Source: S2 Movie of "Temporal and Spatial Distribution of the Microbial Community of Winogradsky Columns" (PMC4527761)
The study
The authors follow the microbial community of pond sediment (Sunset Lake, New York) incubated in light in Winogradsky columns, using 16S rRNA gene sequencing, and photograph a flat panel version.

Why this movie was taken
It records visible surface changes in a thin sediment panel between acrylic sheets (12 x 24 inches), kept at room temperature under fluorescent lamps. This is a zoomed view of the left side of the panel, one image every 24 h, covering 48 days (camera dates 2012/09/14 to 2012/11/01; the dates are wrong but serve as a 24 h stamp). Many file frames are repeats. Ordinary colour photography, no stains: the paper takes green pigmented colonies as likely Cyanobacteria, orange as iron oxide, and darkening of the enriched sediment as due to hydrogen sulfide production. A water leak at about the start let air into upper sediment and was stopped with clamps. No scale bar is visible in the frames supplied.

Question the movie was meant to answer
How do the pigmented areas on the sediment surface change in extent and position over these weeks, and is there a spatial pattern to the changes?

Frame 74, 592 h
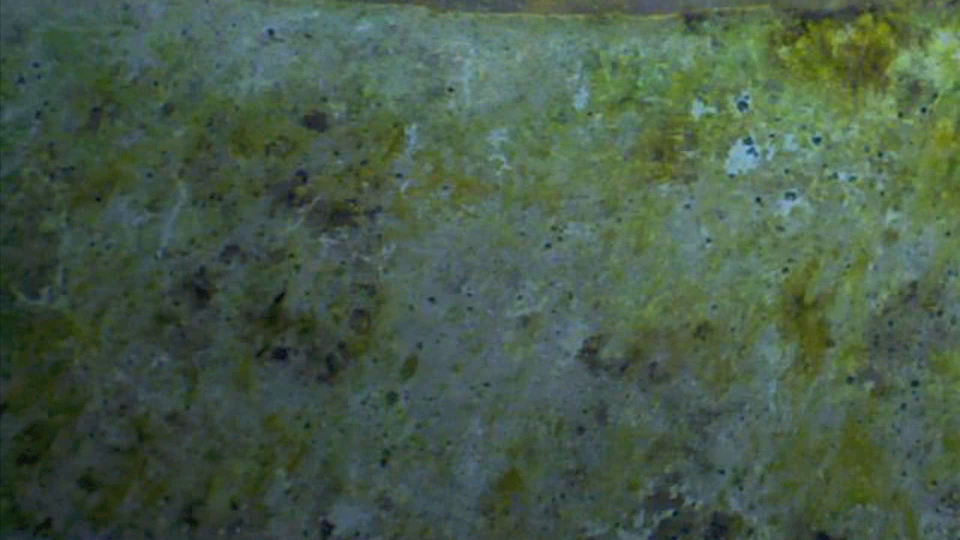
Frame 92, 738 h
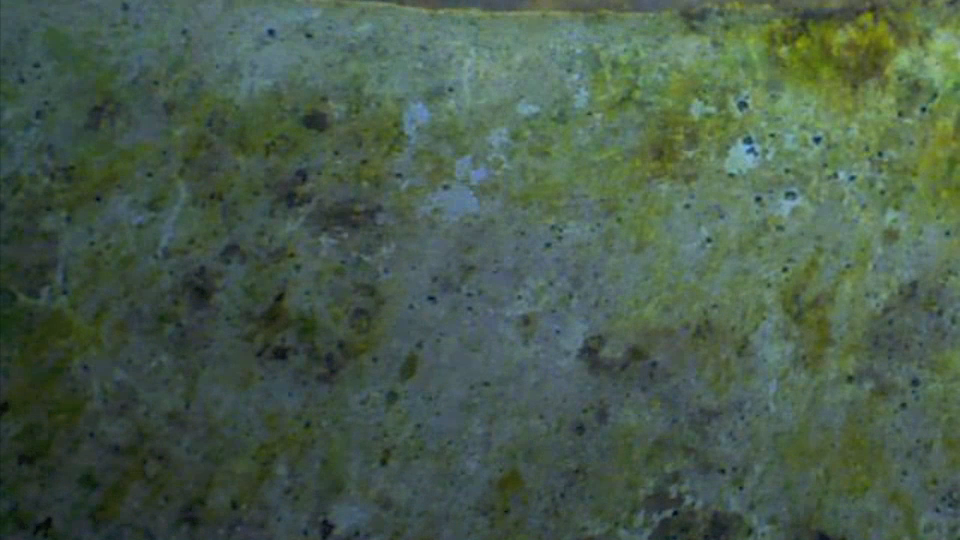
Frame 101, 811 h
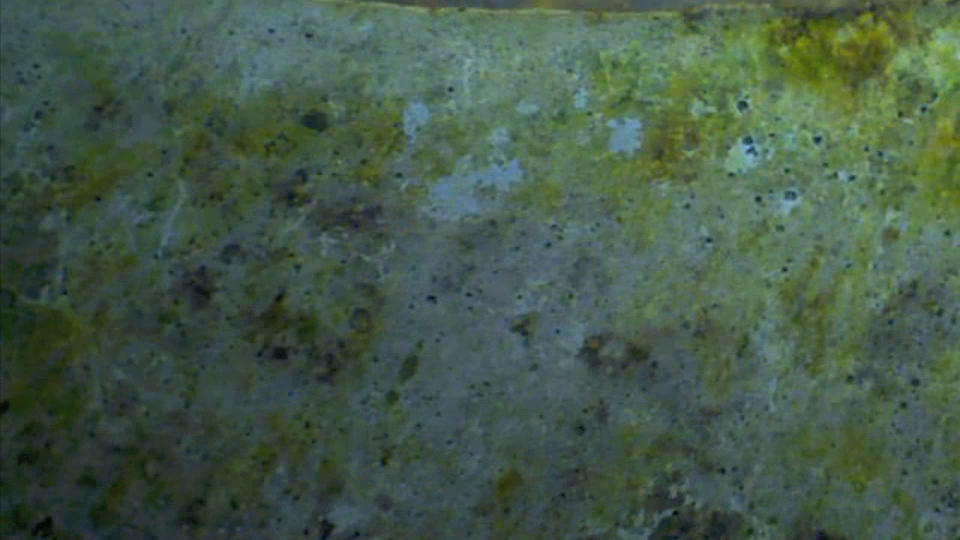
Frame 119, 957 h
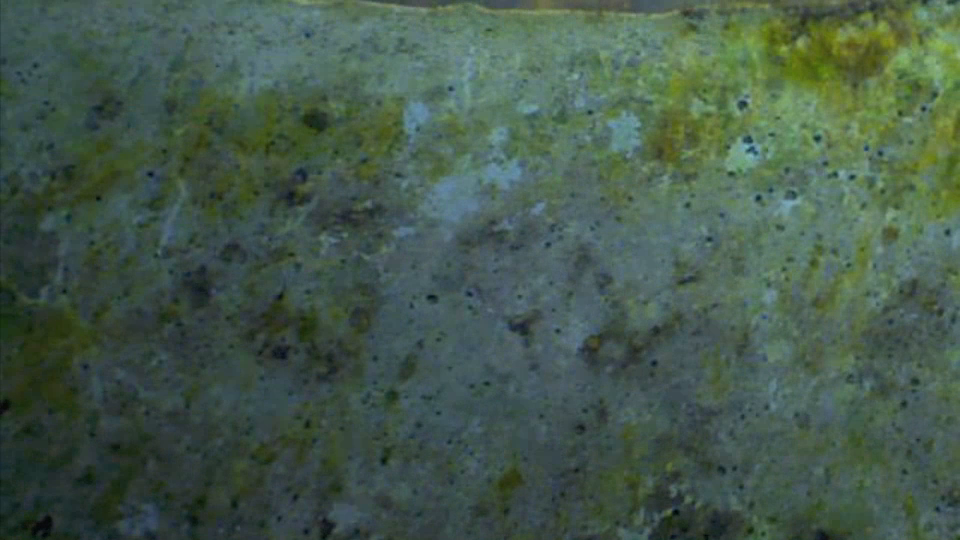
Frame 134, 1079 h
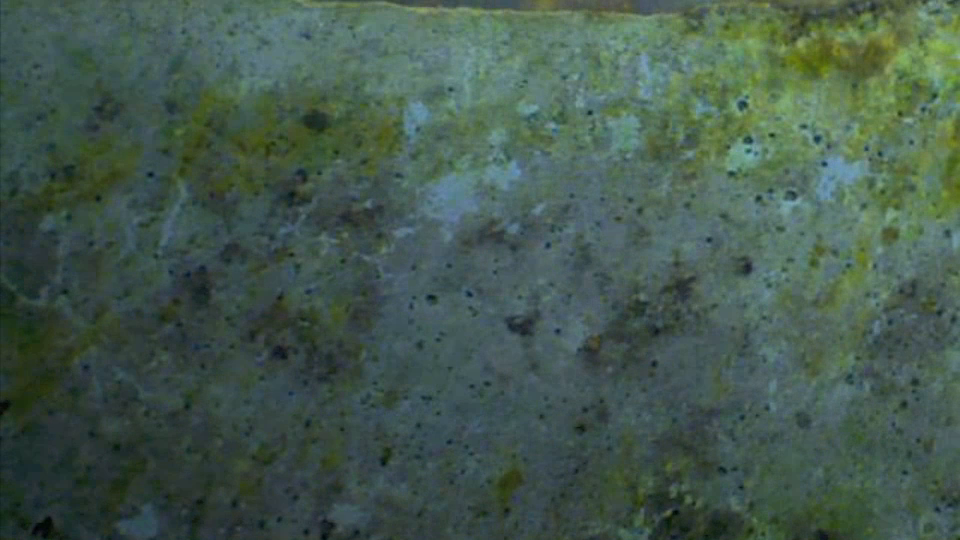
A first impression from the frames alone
Phototroph cover clears behind an advancing edge for weeks. Frames show grey sediment widening in the centre from about 490-520 h. Yellow-green cover just beyond the edge persists, then fades in turn, and the upper right goes last. Global exposure or one panel-wide nutrient collapse would not by itself give this order. Inference: an agent may be spreading from cell to cell or through pore water, such as a grazer, lytic microbe, virus, fungus or outward-diffusing sulfide. A pre-existing nutrient or light gradient could imitate an edge. The notes give the pattern; its cause is still unexplained.

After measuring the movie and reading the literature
Green growth clears behind a slow-moving edge
In a thin mud panel, a grey patch opened in the green-yellow film and spread up and to the right for about a month at a few millimetres a day; the authors already reported this sweep and suggested viruses that kill bacteria, without testing it.

One moving front of clearing is seen, in one panel; its cause is untested and cannot be tested from images.

After registering the 49 daily images, the centre of the view fades first and is bare by about day 30. The upper middle and the right keep their green-yellow colour until about days 18-21 and then lose it. The upper right gains colour until about day 39 and only then starts to fade. Six-day difference maps show the loss as an arc travelling up and right. In the right-hand sector clearing day rises with distance from a fitted origin (Spearman 0.78), at about 7-14 px a day, roughly 0.2-0.45 cm a day on my inferred scale.

Several measurements limit this. The left side barely follows. Smooth random maps can reach the same correlation in up to 29% of trials at the broadest smoothing, and an origin fitted on half the area predicts the other half at only 0.52 to 0.64. Colour correction shifts the dates, and one timing measure bunches them. The visible arc is therefore better evidence than the correlation.

S1 and S4 show the same front because they show the same sediment, so there is no independent repeat. S1 does show the earlier weeks. The film itself appeared from the centre outward, from about day 23 to day 35 of the panel, and the day it peaked predicts the day it cleared about as well as distance does (0.76 and 0.78). Each keeps an effect when the other is held. The wait from greening to clearing lengthens outward from 26 to about 48 days, the last ring including film that had not cleared, which speaks against a fixed lifespan but not against slower ageing in outer film. I put a spreading agent at about 50% and ageing or succession at about 40%.

The source paper already reports the front. The S2 legend describes a wave front sweeping up and to the right; the text calls such zones plaque-like, gives 0.1-0.9 cm a day, proposes phage and asks for confirmation; Fig 7 tracks three zones. Work on soil crusts traced similar bare plaques to a predatory bacterium that is filterable but not viral, so plaque shape does not identify phage.

The finding is real and already printed. What is left is a caution: in this panel clearing order partly repeats growth order. Moving filtered and unfiltered edge material onto young and old film side by side would decide.

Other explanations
1. Ageing, succession or local exhaustion, first grown first lost (about 40%). For: growth order and clearing order run together (onset 0.71, peak 0.76); each keeps an effect with distance held (0.45, 0.48; spaced 0.48, 0.53). Column data show cyanobacterial genera replacing each other over 60 days without a panel front (Fig 3E-F). Against: the greening-to-clearing wait is not constant; slower ageing in outer film could still explain that.
2. Chemical front in pore water. For: the leak let air into upper sediment. Against: loss starts mid-panel, not at the top or the black enriched zone. Unmeasured; counted within the 50%.
3. Fixed light or thickness gradient (under 10%). Day-20 brightness predicts clearing at only 0.38, and distance survives holding it (0.75). Thickness was not measured.
4. Camera or white-balance drift (under 5%). Regions rise and fall at the same time, and the order survives correction, though dates shift.

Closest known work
PMC4527761 (opened): nearest. Same movie, front, direction, tracked speeds and phage idea. Left as new: only the comparison of clearing order with greening order, not seen in the passages read.
PMC9385608 (opened): cm-sized plaques of cyanobacterial clearing in soil biocrusts, caused by a filterable predatory bacterium, Cyanoraptor. Same: localised clearings in cyanobacterial cover. Differs: dryland crust, agent identified by filtration and enrichment, no daily front tracking in the passages read.
PMC10073141 (abstract only): black band disease; a moving cyanobacterial mat, but there cyanobacteria are the spreading agent and not the victim.

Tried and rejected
First onset script crashed and was redone. The onset day from S2 alone was cut off at day 0, so its lags of 20 to 41 days were too short near the origin; S1 replaced them. Brightness change did not mark the arc. A symmetric ring could not be shown. Strong statistical proof of a radial origin was dropped after the smooth-map null and held-out test. The S1 colour jump at days 71-77 coincides with the camera gap; it was not read as biology, though clearing days after it in a check may be affected.

